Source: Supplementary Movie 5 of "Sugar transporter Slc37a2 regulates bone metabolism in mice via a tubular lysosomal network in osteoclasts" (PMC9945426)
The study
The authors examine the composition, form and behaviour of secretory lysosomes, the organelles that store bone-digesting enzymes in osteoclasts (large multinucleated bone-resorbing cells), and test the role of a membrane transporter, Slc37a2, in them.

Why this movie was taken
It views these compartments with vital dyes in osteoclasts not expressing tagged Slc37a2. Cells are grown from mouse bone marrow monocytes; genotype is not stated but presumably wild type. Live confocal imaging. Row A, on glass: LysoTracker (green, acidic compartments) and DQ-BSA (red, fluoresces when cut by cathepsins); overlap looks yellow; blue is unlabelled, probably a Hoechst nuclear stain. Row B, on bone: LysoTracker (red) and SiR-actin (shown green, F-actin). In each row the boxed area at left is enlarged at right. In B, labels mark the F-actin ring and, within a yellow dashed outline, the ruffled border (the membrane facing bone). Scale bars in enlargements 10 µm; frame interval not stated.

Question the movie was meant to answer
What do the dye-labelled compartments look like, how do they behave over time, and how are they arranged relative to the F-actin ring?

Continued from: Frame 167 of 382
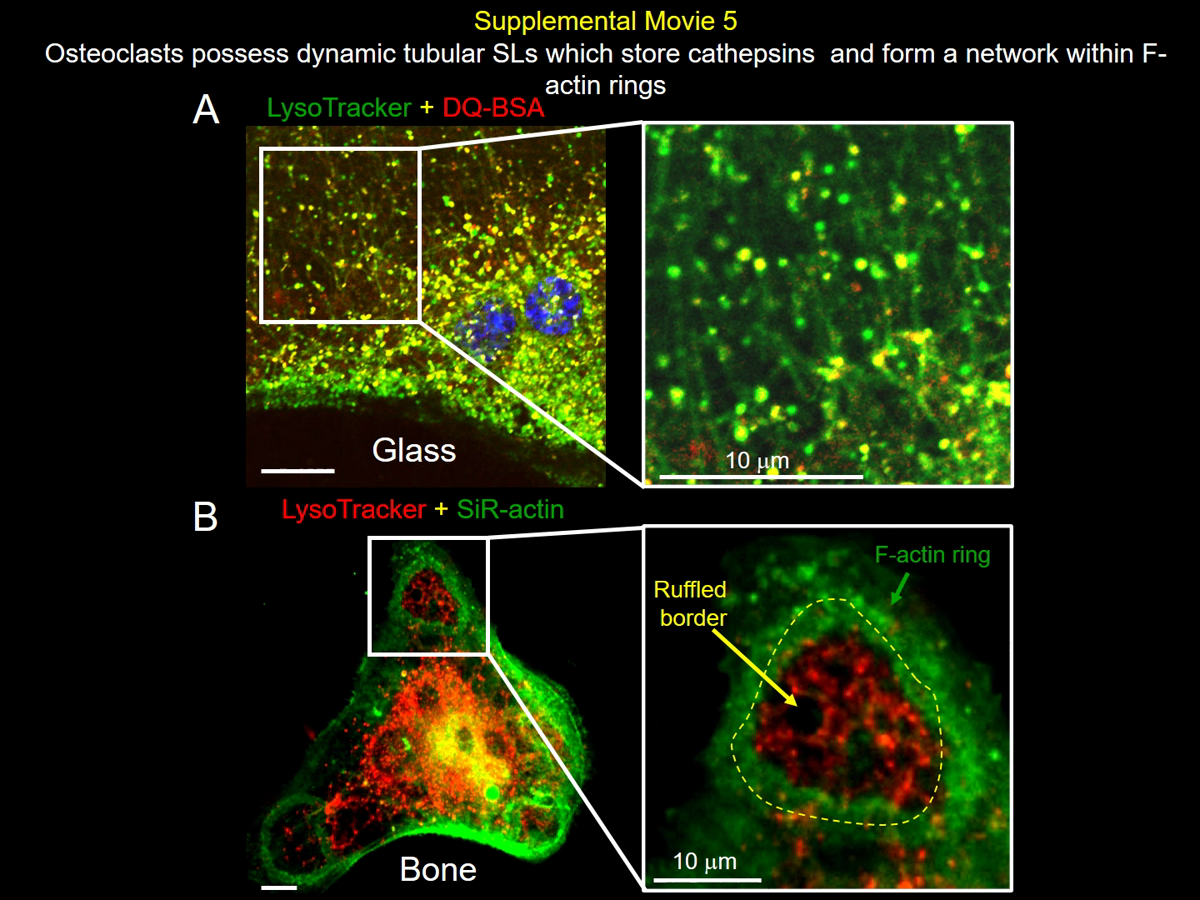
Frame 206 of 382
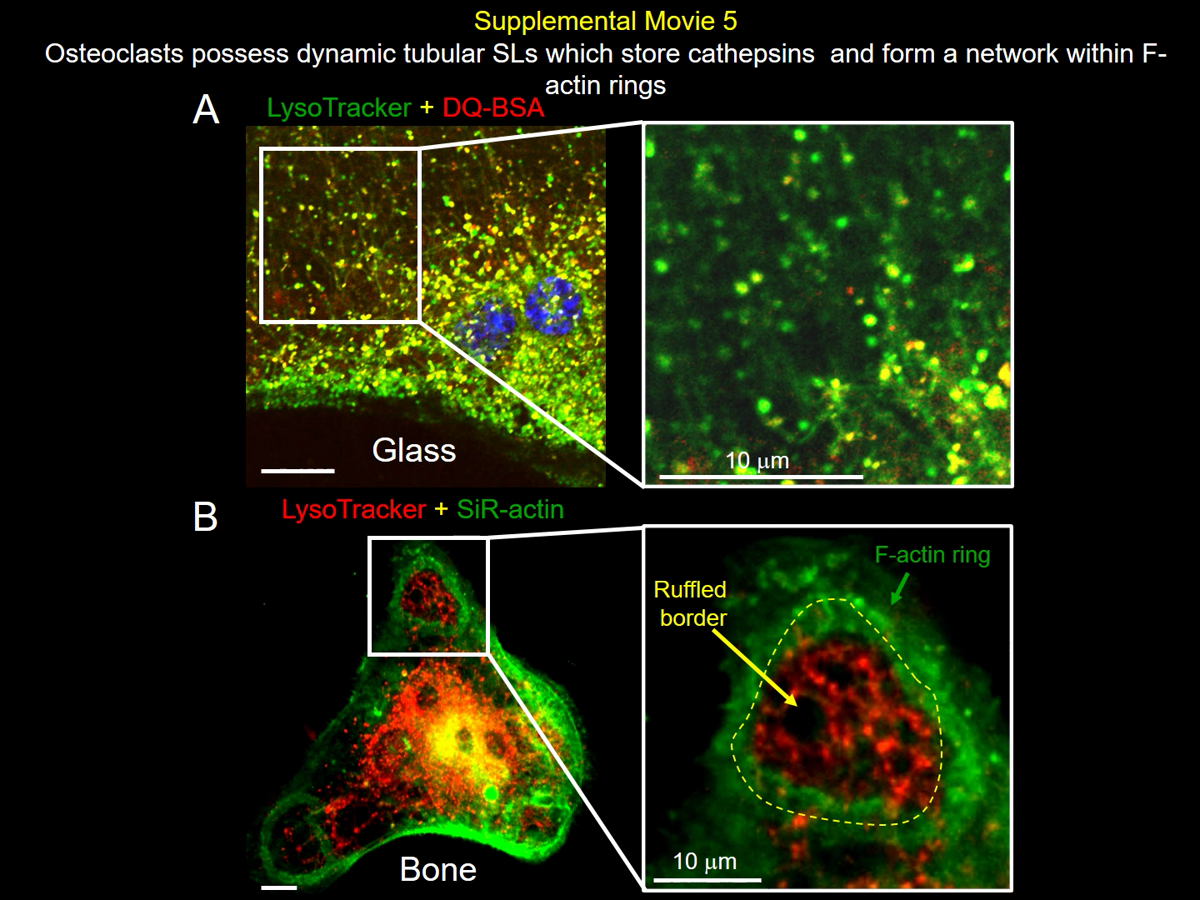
The osteoclast on bone packs its acidic network more densely without enlarging or moving the resorption site. Strands continue to fill the former fork and thicken at the centre of the mesh, and small loops stand out on the far side of the network. The upper loop keeps a clear centre of about 2–2.5 µm, although its outline flattens, so it is one of the lasting features. The rounded LysoTracker-poor gap beside it widens slightly, from about 3.6 to 4 µm. Slow widening is hard to square with a rigid obstacle; a swelling vacuole or a membrane domain that sheds its tubules would fit better.

On the cell-body side, acidic spots gather again into a column just outside the ring, so that supply pool breaks up and re-forms. None is seen crossing the steady F-actin band, and slight refocusing could contribute.

The glass replay nears its known end and adds nothing independent; fine curved tubules again show beside the dense vesicles as the long ones fade.

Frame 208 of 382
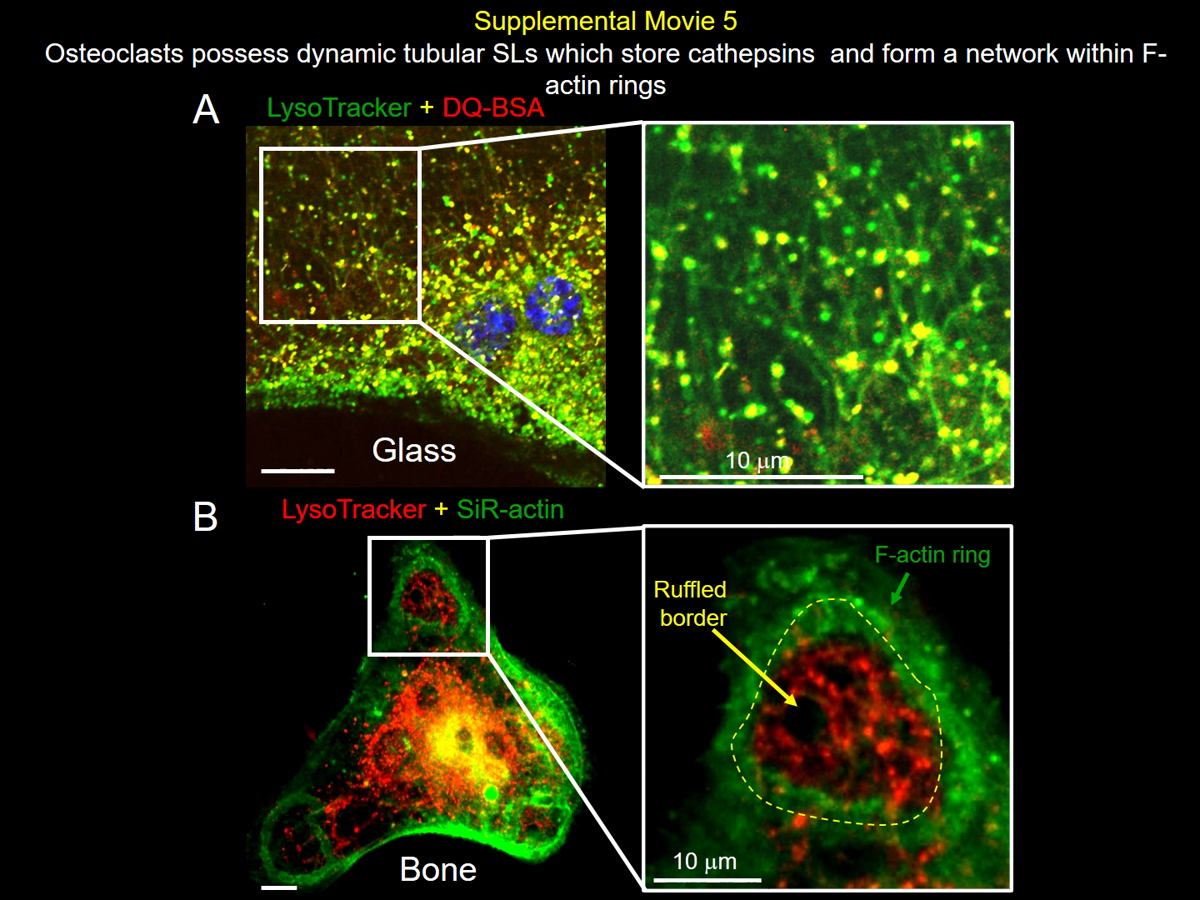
The osteoclast on glass has not regrown its acidic tubules or regained proteolysis. The long LysoTracker-positive tubules, the short rods and the strong DQ-BSA signal return together in two frames, in the same starting arrangement as before, so a fourth pass of the same recording begins. As at the earlier restarts, the difference from the last frames combines real rearrangement with probable bleaching and focus loss, and adds no independent evidence.

On bone, the osteoclast changes little over these two frames. The acidic network keeps its upper loop and the large LysoTracker-poor gap within a steady F-actin ring. Its finer strands look slightly more beaded and the small far-side loops are less distinct, but so small a change could be noise or slight refocusing. The acidic column on the cell-body side stays just outside the ring, with no visible entry, so delivery from that pool remains unproven.

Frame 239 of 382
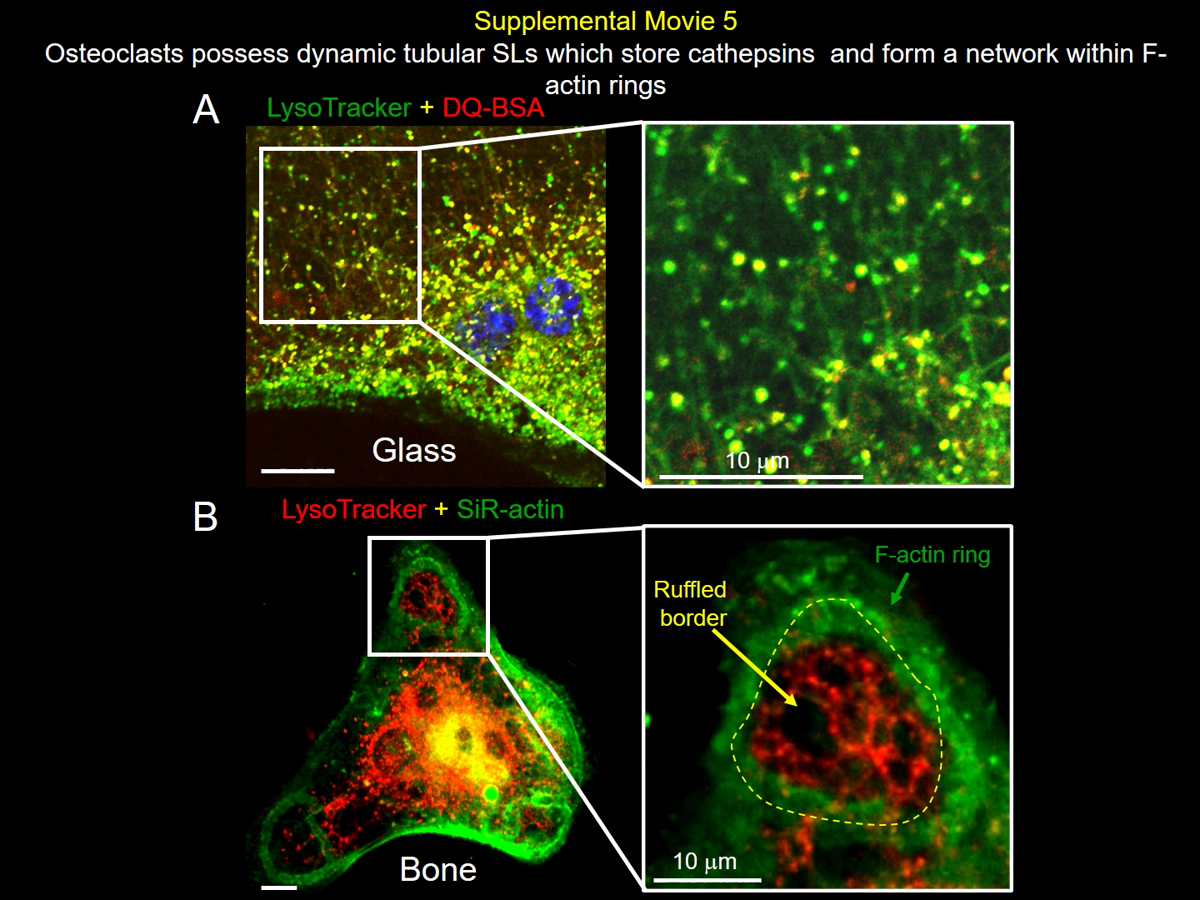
The osteoclast on bone concentrates its acidic stores into a thick branch and opens space on either side of it, while the resorption site stays fixed. Strands are beaded and closely packed at first. Late on, acidic material gathers into a thick branch at the centre of the mesh, and a distinct ring opens on its far side. The LysoTracker-poor gap on the near side does not merely persist: it becomes oblong and widens a little, to about 4.3 µm. Tubules there are probably being pushed aside or are sliding together and merging, so stores are redistributed and not lost. Part of the change comes within the last few frames, so slight refocusing may contribute, but the gap has been growing gradually.

The acidic column on the cell-body side becomes denser and more elongated just outside the F-actin ring, and more acidic material now reaches the inner face of the actin band. It could be gathering stores, but no entry or fusion is resolved.

On glass, the replay again shows rods giving way to round compartments and one vesicle moving toward the dense cytoplasm, which adds no independent evidence.

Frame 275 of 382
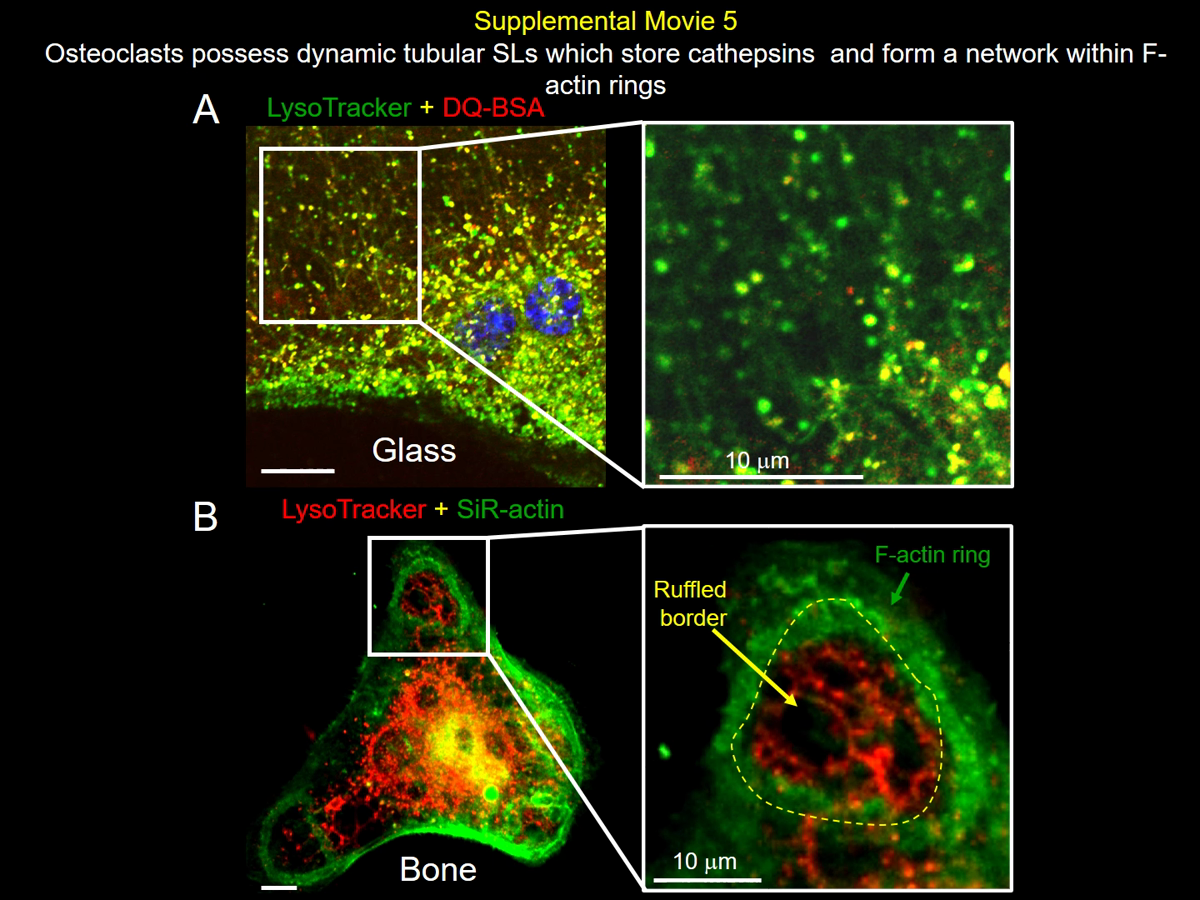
The osteoclast on bone keeps opening gaps in its acidic network while the resorption site stays fixed. The large gap widens steadily, from about 4.3 to 5.1 µm, and the ring on the far side opens too, leaving the thick branch between them as the main store. A fine curved strand is left along the gap's upper edge. Steady growth argues against a fixed obstacle and against a brief focal slip; a swelling vacuole, for example one carrying resorbed material, or a tubule-free membrane domain would fit, but nothing here labels either.

Acidic material also overlaps more of the F-actin band facing the cell body, so the network no longer stops cleanly at that margin. Outside it, the acidic column slims to a narrow strand. Delivery and dispersal are both possible, as no entry is resolved. A bright actin spot comes into view several micrometres beyond the cell edge with no visible connection, and shifts from one moment to the next, which again favours a loose fragment over a podosome.

The glass replay nears its known end and adds no independent evidence.

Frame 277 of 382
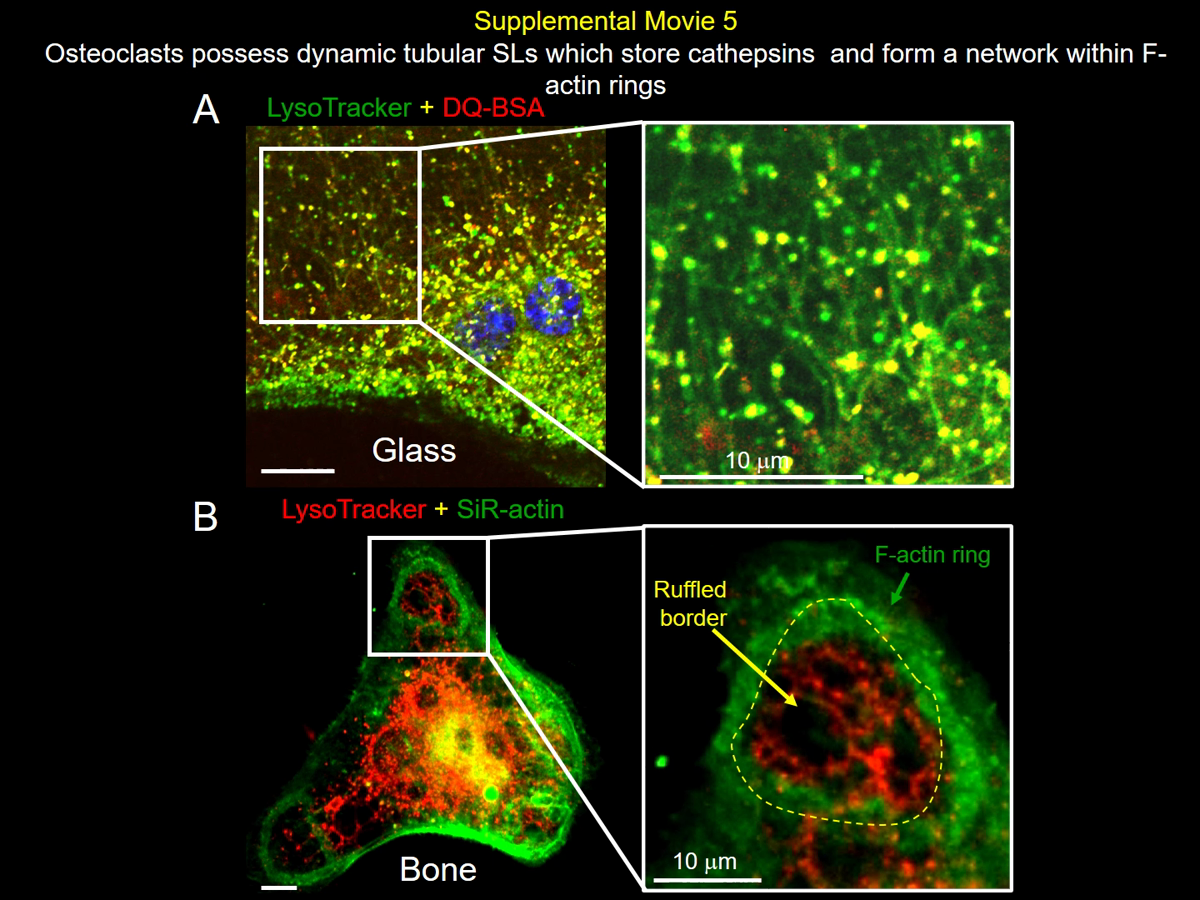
The osteoclast on glass has not regrown tubules or regained proteolysis. The long LysoTracker-positive tubules, the short rods and the strong DQ-BSA signal return together in the known starting arrangement, so a fifth pass of the same recording begins and adds no independent evidence.

On bone, the osteoclast keeps the layout it had just reached: the thick acidic branch, the open far-side ring and the fine strand at the large gap all last, within an unchanged F-actin ring. The coarsening therefore survives at least briefly, and only small beads along the links differ. Just outside the ring, acidic spots reappear beside the narrow strand, so its slimming was at least partly reversible and is weak evidence for delivery; stores shifting in and out of the focal plane would suffice. The actin spot beyond the cell edge moves about 1 µm while the ring stays still, again fitting a loose fragment.

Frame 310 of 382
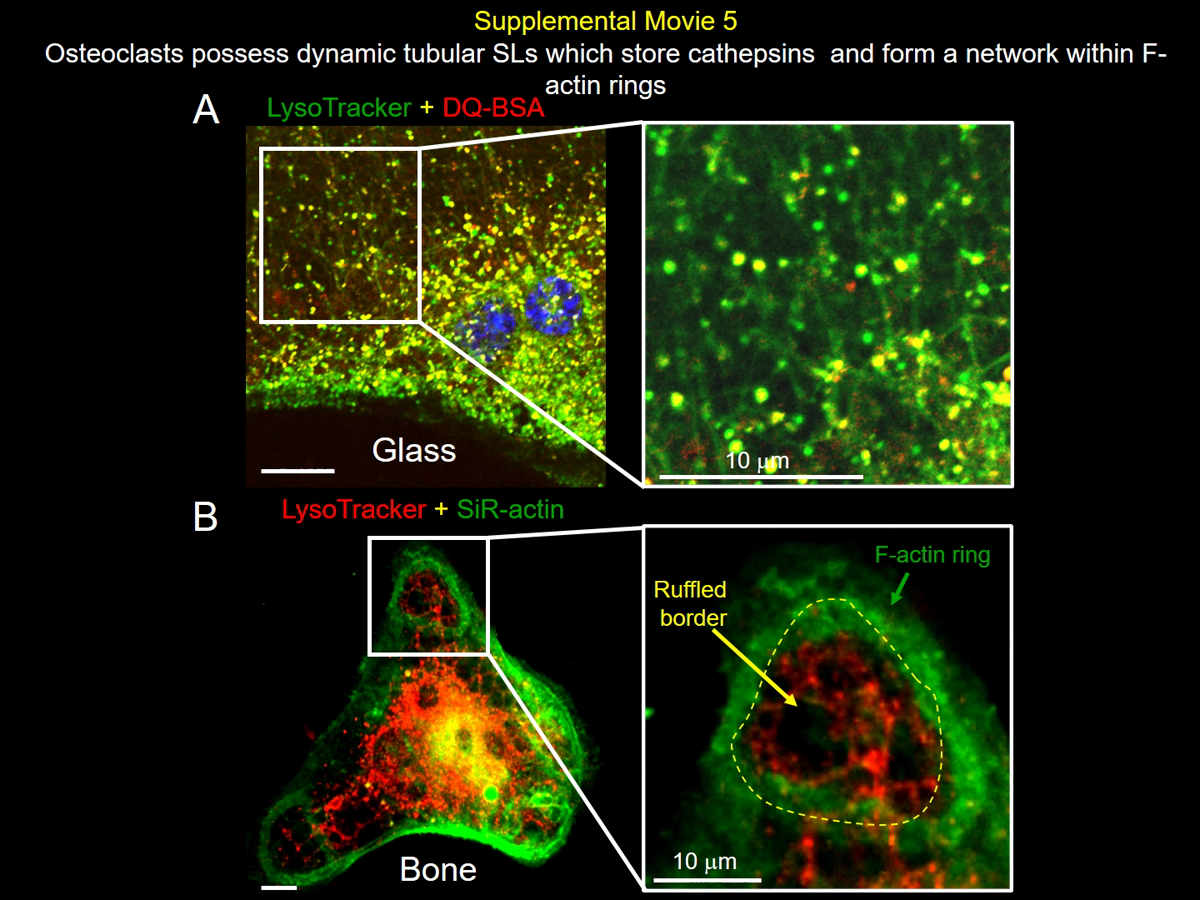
The osteoclast on bone keeps its coarsened acidic network while the far side opens further. The thick branch lasts, dimming only near the end, and the far-side ring widens from about 2.8 to 3.5 µm. The large gap holds its size, at a little over 5 µm, and the strand on its upper edge is fainter but still traceable. The upper strands become slimmer and more beaded and the upper loop's centre widens slightly. Stores are therefore becoming concentrated in fewer, thicker tracts, although slight refocusing could thin the upper strands.

Outside the ring, scattered acidic spots give way to a narrow strand with side branches, leading from the ring's margin toward the cell body, and acidic material still overlaps the F-actin band there. Stores may be aligning along a microtubule track, but no entry is resolved. The F-actin ring stays in place. The actin spot moves about 5 µm along the cell edge and then leaves the enlarged field, again fitting a loose fragment.

The glass replay shows rods giving way to round compartments again, adding no independent evidence.

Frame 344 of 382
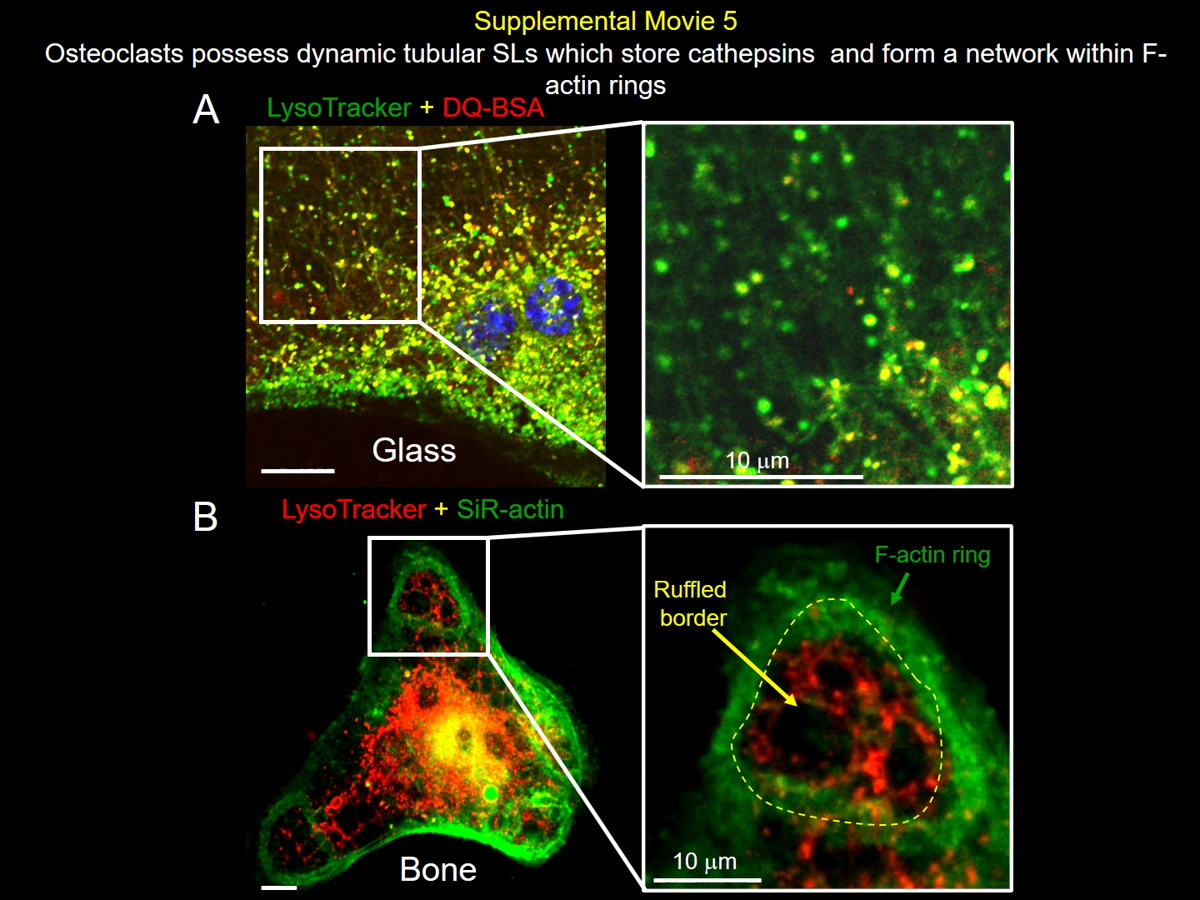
The osteoclast on bone consolidates its acidic network around open spaces, without moving the resorption site. The upper loop regains a clear rounded outline, the far-side loop widens to almost 4 µm, and the large gap grows slightly, to about 5.5 µm, pressing the strand below it toward the ring's cell-body margin. The thick branch stands between the two openings. Because these features last and enlarge, the network seems to be bundling into fewer tracts around acid-poor spaces. Microtubule guidance, expanding vacuoles or tubule-free membrane domains could each cause this. Slight refocusing could sharpen the pattern.

Acidic material continues to overlap the F-actin band facing the cell body, about as much as before. Outside that band, the branched strand thins into weaker spots, so my suggested microtubule alignment was short-lived at best, and delivery remains unproven. The F-actin ring holds steady while the actin spot wanders farther from the cell, which again favours a loose fragment.

The glass replay nears its known end and adds no independent evidence.

